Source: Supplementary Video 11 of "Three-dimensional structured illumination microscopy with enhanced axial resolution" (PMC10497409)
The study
The authors develop optical and deep-learning methods aimed at axial resolution in 3D SIM, and test them on fixed and live cells.

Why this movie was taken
It is a second example cell ("cell #2") for live two-colour volumetric imaging at low illumination. A live human U2OS cell stably expresses LAMP1-EGFP, marking lysosomal membranes (cyan), and is stained with LysoTracker Red DND-99, a dye for acidic organelles that marks the lysosome interior (magenta). Both panels are 3D projections of the same cell. Left: 3D SIM reconstruction from raw, low signal-to-noise data. Right: the same data after two neural-network denoising steps and a network step for isotropic resolution. The printed clock runs from 0 to 1121 s; the interval for this cell is not stated. The file has 360 frames, so some may repeat a timepoint or change the viewing angle (unsure). The methods describe bleach correction of network outputs for videos. Scale bar 5 µm.

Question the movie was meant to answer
What do the lysosomes look like and do over time in the two channels, and how do the two reconstructions compare?

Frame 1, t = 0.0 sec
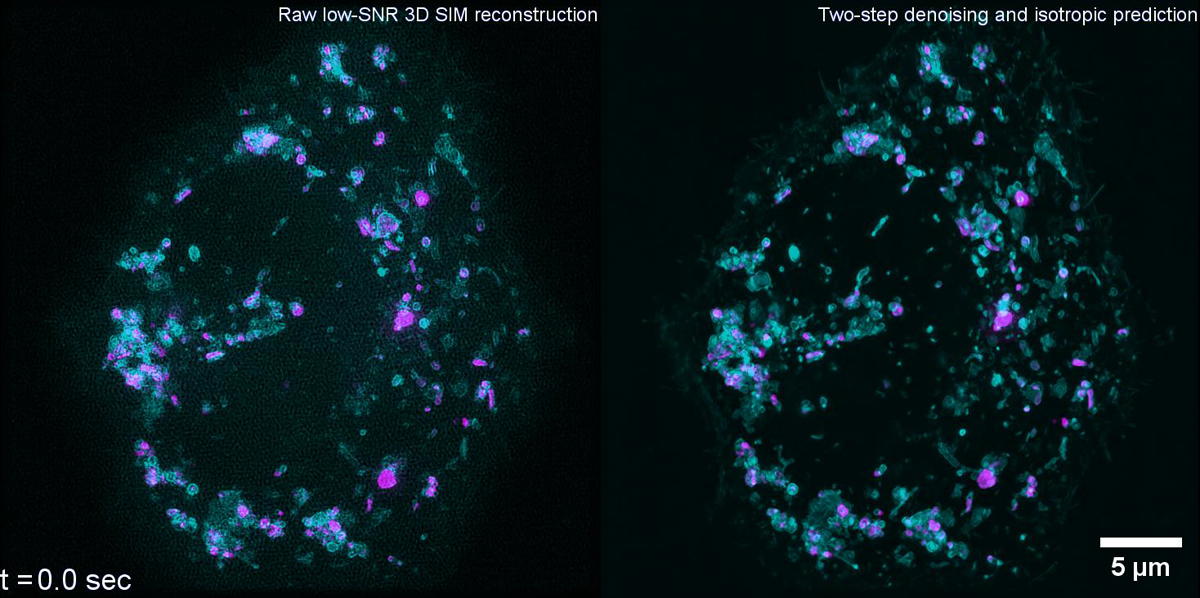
This U2OS cell keeps its degradative system as many separate lysosomes and late endosomes. LAMP1-EGFP marks their limiting membrane, while LysoTracker, a weak base, becomes protonated and trapped where the V-ATPase has acidified the lumen. In cells generally, kinesins and dynein carry these organelles along microtubules, and they fuse, split and exchange content with endosomes and autophagosomes. The movie will follow that traffic for about 19 minutes, with the light dose kept low because LysoTracker-loaded lysosomes are easily photodamaged.

At the start the lysosomes crowd around a large oval region almost free of both markers, probably the nucleus. They gather in clusters along its edge, and one file extends across it, perhaps lying over, under or in a groove of the nucleus. The population is mixed: many small LAMP1 rings enclose LysoTracker, others hold little, and a few large bodies are packed with dye but show weak LAMP1. The poorly filled rings may be less acidic, or be late endosomes or LAMP1 carriers, though dim dye could also escape detection. Fine LAMP1-positive projections at the cell margin, clearer after denoising, suggest that some LAMP1 reaches the plasma membrane.

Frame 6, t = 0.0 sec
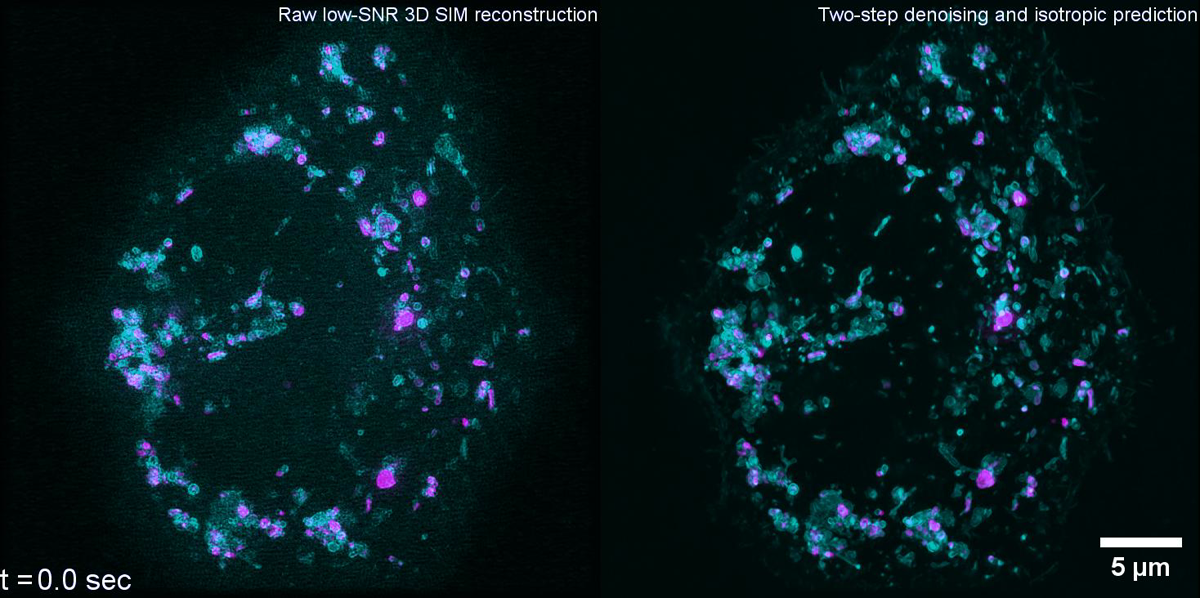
The lysosomes have not had time to do anything here: the clock still reads 0 s, so this is one instant seen from a slowly turning viewpoint. The small sideways shifts are parallax, not motor-driven transport, and no fusion, fission or change in LysoTracker loading can be read from them.

The turn does hint at how the lysosomes are stacked in depth. The isolated LAMP1 ring and the thin LAMP1-positive streak over the nuclear area drift about 0.2 µm one way, while the upper and lower of the large dye-packed bodies beside the nucleus drift the other. The middle body hardly moves, so even these neighbours do not share one level. The ring and streak probably lie against one face of the nucleus rather than inside it. The far tip of the file crossing the nucleus moves too little to show whether it lies above, below or in a groove. A larger turn should settle that.

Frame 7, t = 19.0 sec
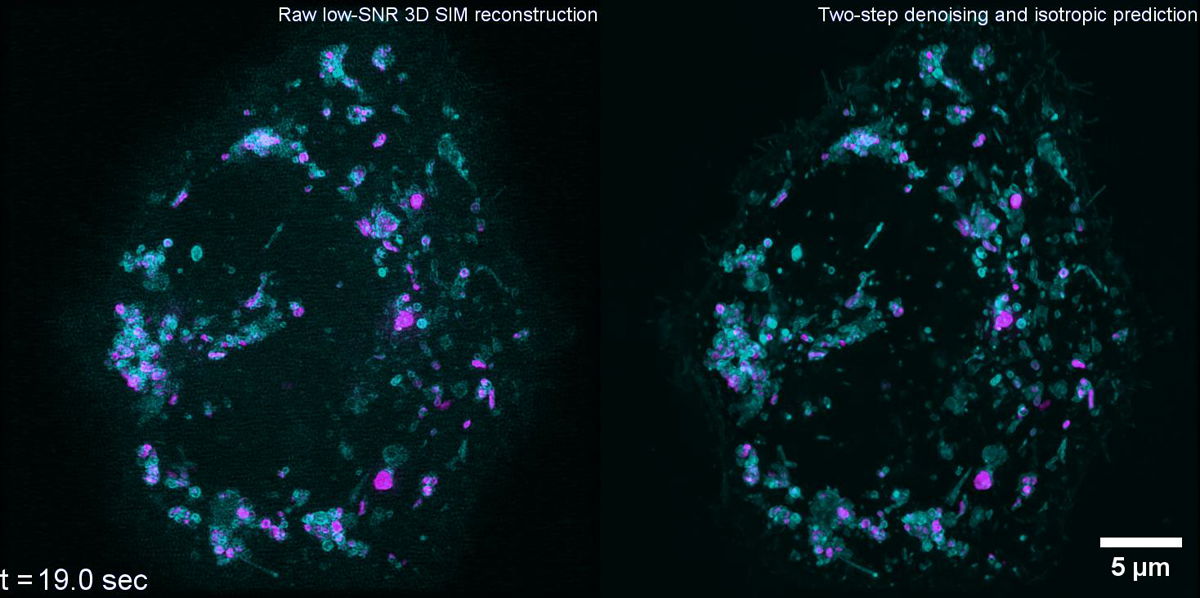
The lysosomes hold their overall arrangement while LAMP1 membrane is drawn out around them. The perinuclear clusters, the file across the nuclear area and the dye-packed bodies barely move, so local changes are real. At the lower cluster, a spot-tipped LAMP1 tubule that was already about 1.9 µm long at 0 s has grown to about 2.5 µm. Its bright tip leads, as expected when a motor pulls on membrane. In COS-7 cells such lysosomal tubules need microtubules and the kinesin StARD9 (PMC10203878), and a similar mechanism is probable here.

Over the nucleus, the LAMP1 streak has shifted about 0.7 µm and lengthened slightly, with a knob at one end, while the nearby ring stays put. Beside the lower dye-packed body, a straight LAMP1 tubule of about 2 µm has appeared where none stood 19 s earlier. All three show little LysoTracker, fitting membrane drawn out without much acidic content, though a vesicle moving during volume capture could smear similarly.

A LAMP1-bounded compartment about 1.5 µm wide next to that body is now distinct; swelling, fusion or reorientation could explain it.

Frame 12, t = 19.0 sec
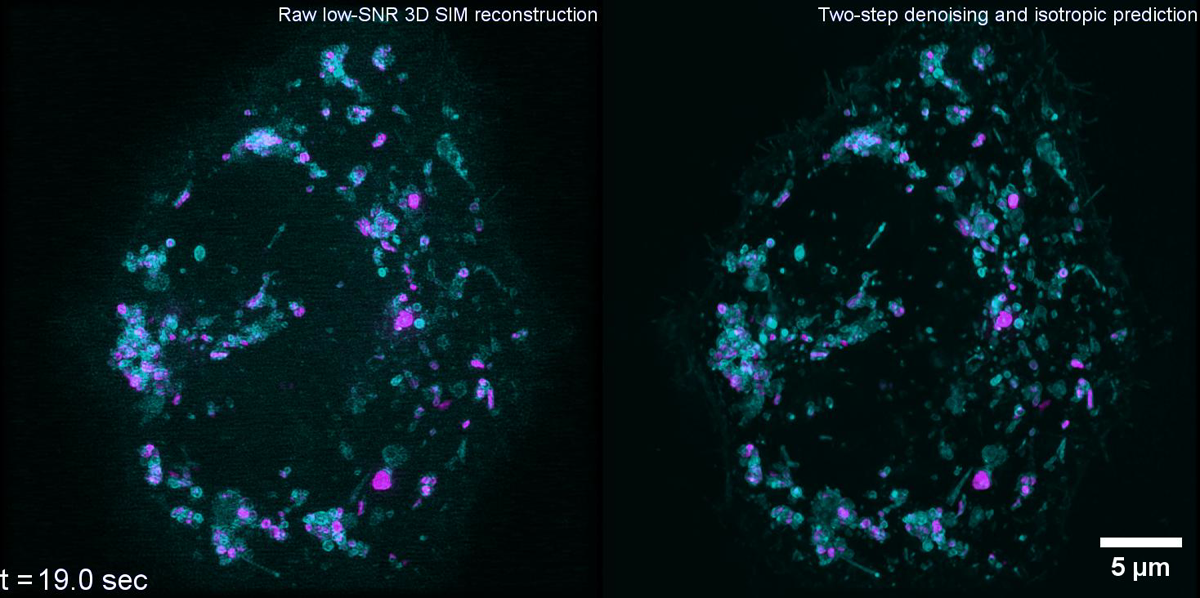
The lysosomes show no new activity here, because the clock stays at 19 s and only the viewing angle turns. Nothing new can be said about transport, fusion or acidification.

The turn does test the structures described before. Over the nuclear area, the LAMP1 tubule and its knob shift together and stay joined, as do the lower cluster's tubule and its tip. Each is therefore probably one continuous membrane rather than a chance overlap of objects at different depths, though a vesicle moving during volume capture would look the same. The faint LAMP1-bounded compartment also keeps its rounded outline beside its dye-packed neighbour.

The isolated ring drifts slightly toward the nuclear centre, the upper dye-packed body drifts the opposite way, and the dye-packed body below it hardly moves. Those two bodies probably sit at different heights along the nuclear flank. The file again barely shifts, so its position relative to the nucleus remains unresolved.

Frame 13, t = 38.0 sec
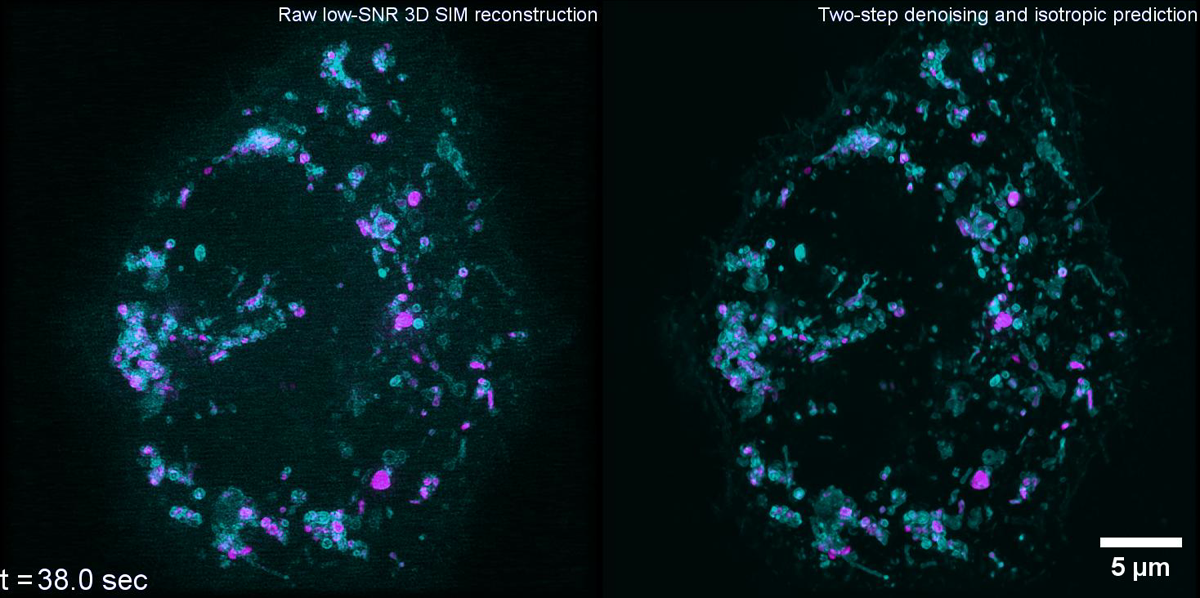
The lysosomal system is splitting into a settled part and a mobile part. The perinuclear clusters, the file across the nuclear area and the large LysoTracker-packed bodies stay put, while thin LAMP1 tubules and small dye-filled lysosomes turn over within 19 s. The knobbed tubule over the nucleus has left its site, and a similar one now lies about 4 µm away beside the file, roughly along the old one's axis. If they are the same object, it is probably a motor-driven carrier averaging about 0.2 µm/s, though loss and new formation remain possible.

The lower cluster's tubule continues as one straight, spot-tipped strand of about 2.6 µm, so its growth has slowed in this step. The tubule that had appeared beside the lower dye-packed body has shortened to about 1 µm. On the far side of the nucleus, a weakly dye-filled LAMP1 ring has gained a thin tail over 1 µm long, consistent with membrane being pulled out along a microtubule.

The faint compartment above the lower dye-packed body now appears as two touching rings, so my earlier reading of one compartment may be wrong; it may have divided, or two docked organelles may have turned into view.

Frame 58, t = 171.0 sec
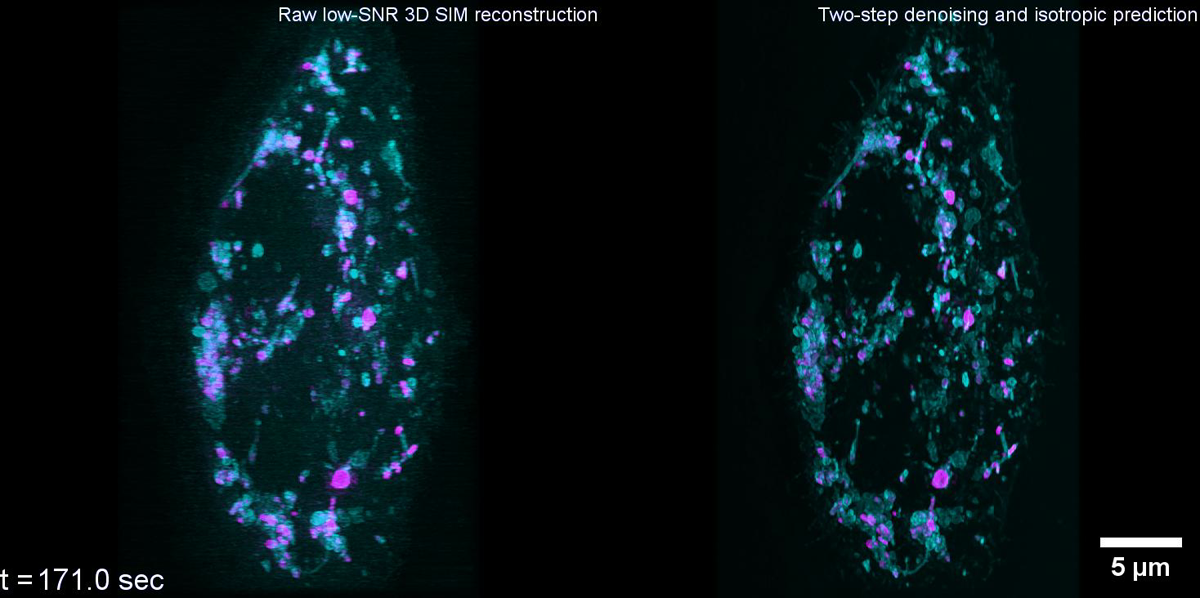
The lysosomes draw out long LAMP1 membrane and send one organelle on a fast run, while the main clusters and dye-packed bodies stay anchored. The narrowing is the view tilting. At the lower cluster the spot-tipped tubule lengthens from about 2.6 to 5 µm between 38 and 76 s, bending into an arc as it follows a curved path. By 114 s it reaches toward the next cluster and stays. Growth led by the tip fits a motor pulling along a curved microtubule.

On the cell's outer flank, a LysoTracker-filled rod seems to leave its place after 38 s. It appears as a stretched dye streak with a LAMP1 tail, moves roughly 7 µm toward the upper pole by 95 s, up to about 0.17 µm/s, then almost stops. That pattern fits a motor-driven run ending in a pause, with 19 s sampling leaving its identity open.

From about 57 s the cluster at the upper nuclear rim also sends out a straight, dye-tipped tubule along the nuclear margin, 3-4 µm long by 171 s. A LAMP1 ring slides across the middle dye-packed body by overlap at different depths. The dye-filled rod near the lower body keeps its level; the turn only brings it into line with the lower cluster.

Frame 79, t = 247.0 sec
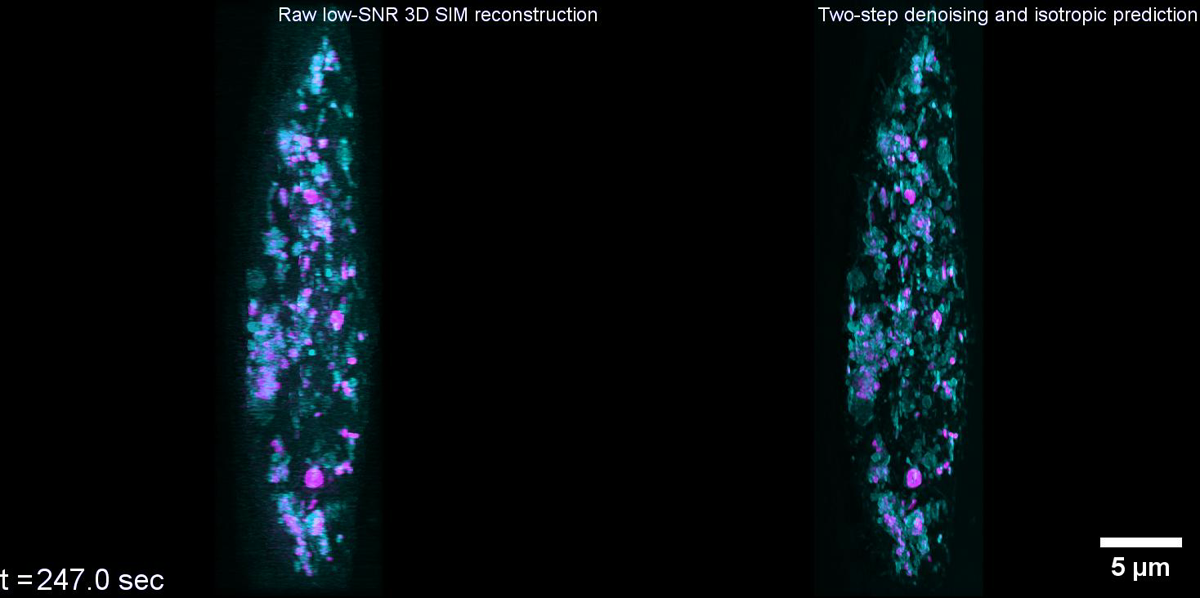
The lysosomal system hands a membrane tubule from one cluster to another. At 190 s the straight LAMP1 tubule is still joined to the upper rim cluster. By 209 s its dye-containing leading end has advanced about 1.5 µm along the nuclear margin and touches the next rim cluster down, while its rear end parts from the first. By 228 s the gap behind it is clear. Motor-driven movement along a microtubule explains this best, with scission at the rear; loss of one tubule and growth of another within 19 s is less likely because shape and dye-tipped end are kept.

The curved tubule at the lower cluster stays visible as a folding hook through 228 s, and only the crowded, nearly edge-on view at 247 s hides it, so its loss cannot be claimed. The upright one above the lower rim cluster fades.

The large dye-packed bodies remain bright, suggesting retained acidity, though bleach correction prevents measuring it. A large LAMP1 ring at the nuclear rim stays nearly dye-free. The ring beside the middle dye-packed body separates further as the view turns, supporting overlap rather than fusion. The nuclear clearing closes because lysosomes along its flanks now overlap.

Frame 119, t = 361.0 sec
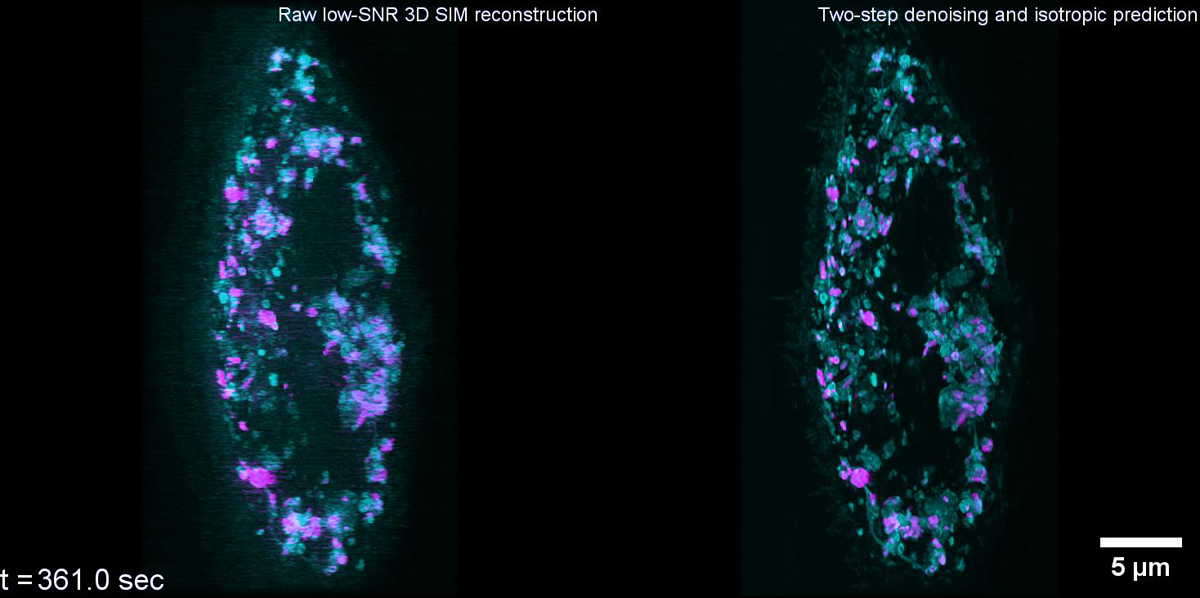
The lysosomes occupy the whole depth of a flat cell: edge-on at about 285 s, they fill a slab about 3 µm thick and reach both flat faces of the imaged volume, so some may lie outside it. The upper and middle dye-packed bodies sit near opposite faces, which supports the height difference inferred earlier. The view then emerges from the opposite side, so the apparent swap of flanks and the reopened nuclear clearing are viewpoint changes, not migration.

Along the axis the turn does not shorten, real traffic continues. From about 285 to 323 s, a LysoTracker-filled rod moves roughly 3.5 µm away from the lower dye-packed body, about 0.09 µm/s, then stops, as motor-driven runs do. A compact dye-filled lysosome stays where it set out, and a LAMP1 thread stretches between the two at 304 s and thins by 342 s. That may be a lysosome dividing as one part is pulled away, or two docked organelles separating.

As the view opens, the lower cluster's curved LAMP1 strand is seen again from 304 s, reaching up to just beneath the lower dye-packed body, which suggests that it outlasted the edge-on view and grew longer. That body has a smaller dye-filled neighbour; contact alone does not show fusion.

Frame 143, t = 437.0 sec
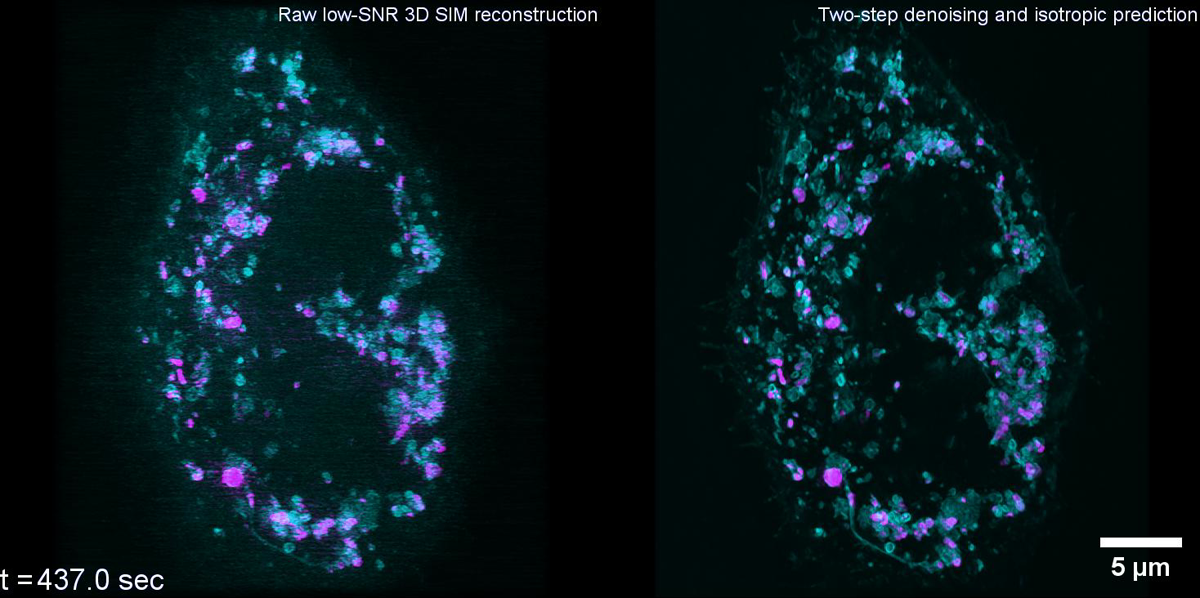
The lysosomes spend this interval mostly anchored, and the cell's widening is the view turning face-on, not spreading. One of the large acidic bodies changes state, however: from about 399 s the upper dye-packed body dims in the processed view, losing roughly 30% of its LysoTracker signal by 437 s while the lower body beside the nucleus loses only a few percent. Less acid content, leakage or loss of volume could explain that. General bleaching would not single out one body so strongly, though the raw view shows a smaller early drop.

The rim clusters and a lone LysoTracker spot over the lower nuclear area barely move along the axis the turn spares, showing that small lysosomes can also pause for over a minute. The file stays joined to the rim cluster while clearings open on both sides, giving the nuclear area a two-lobed look. A nuclear groove is likely, though the file could still pass above or below an unlobed nucleus.

Beneath the lower dye-packed body, the curved LAMP1 strand, roughly 8-9 µm long, persists toward the lower cluster, with a dye-filled rod near its upper end and a dye-poor LAMP1 ring seated along it. It is probably a long tubule held along a microtubule.

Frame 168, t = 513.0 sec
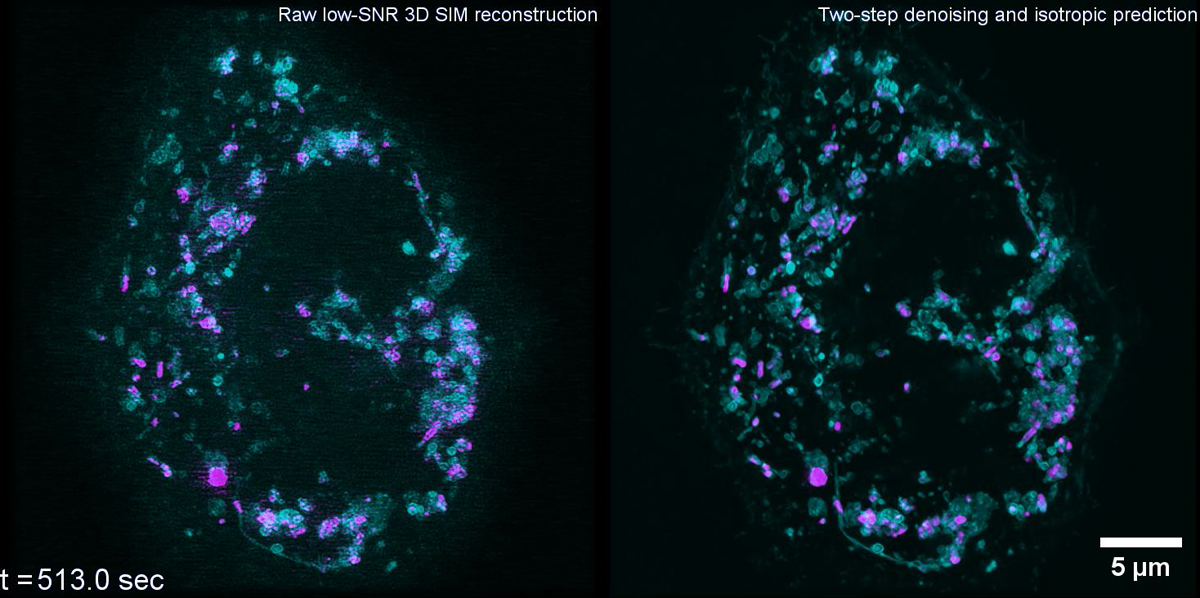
The lysosomes remain mostly anchored while a few are drawn out and one large acidic body fades. The upper dye-packed body keeps dimming and is now small and pale, while the lower one stays bright. Loss of acidity, leakage or fission would each fit, and the movie cannot separate them.

Along the upper nuclear margin, the beaded chain leading to the rim cluster tightens into one thin LAMP1 strand with a LysoTracker-filled tip, about 4 µm overall. It may be a tubulated lysosome held along a microtubule, though the turning view could also be aligning separate vesicles. On the outer flank, a dye-filled rod shifts about 0.5 µm toward the lower pole between 494 and 513 s, leaving a LAMP1 strand behind it.

The long curved strand below the lower dye-packed body persists with its rod and its seated dye-poor ring, so stable and remodelled membrane coexist.

A bright, dye-poor LAMP1 body stays beside the upper rim cluster; their smoothly widening gap fits different depths rather than budding. The lone LysoTracker spot over the nucleus remains parked. The file now separates partly from the main rim cluster, so the junction I described at 437 s was partly overlap, and a nuclear groove remains unproven.

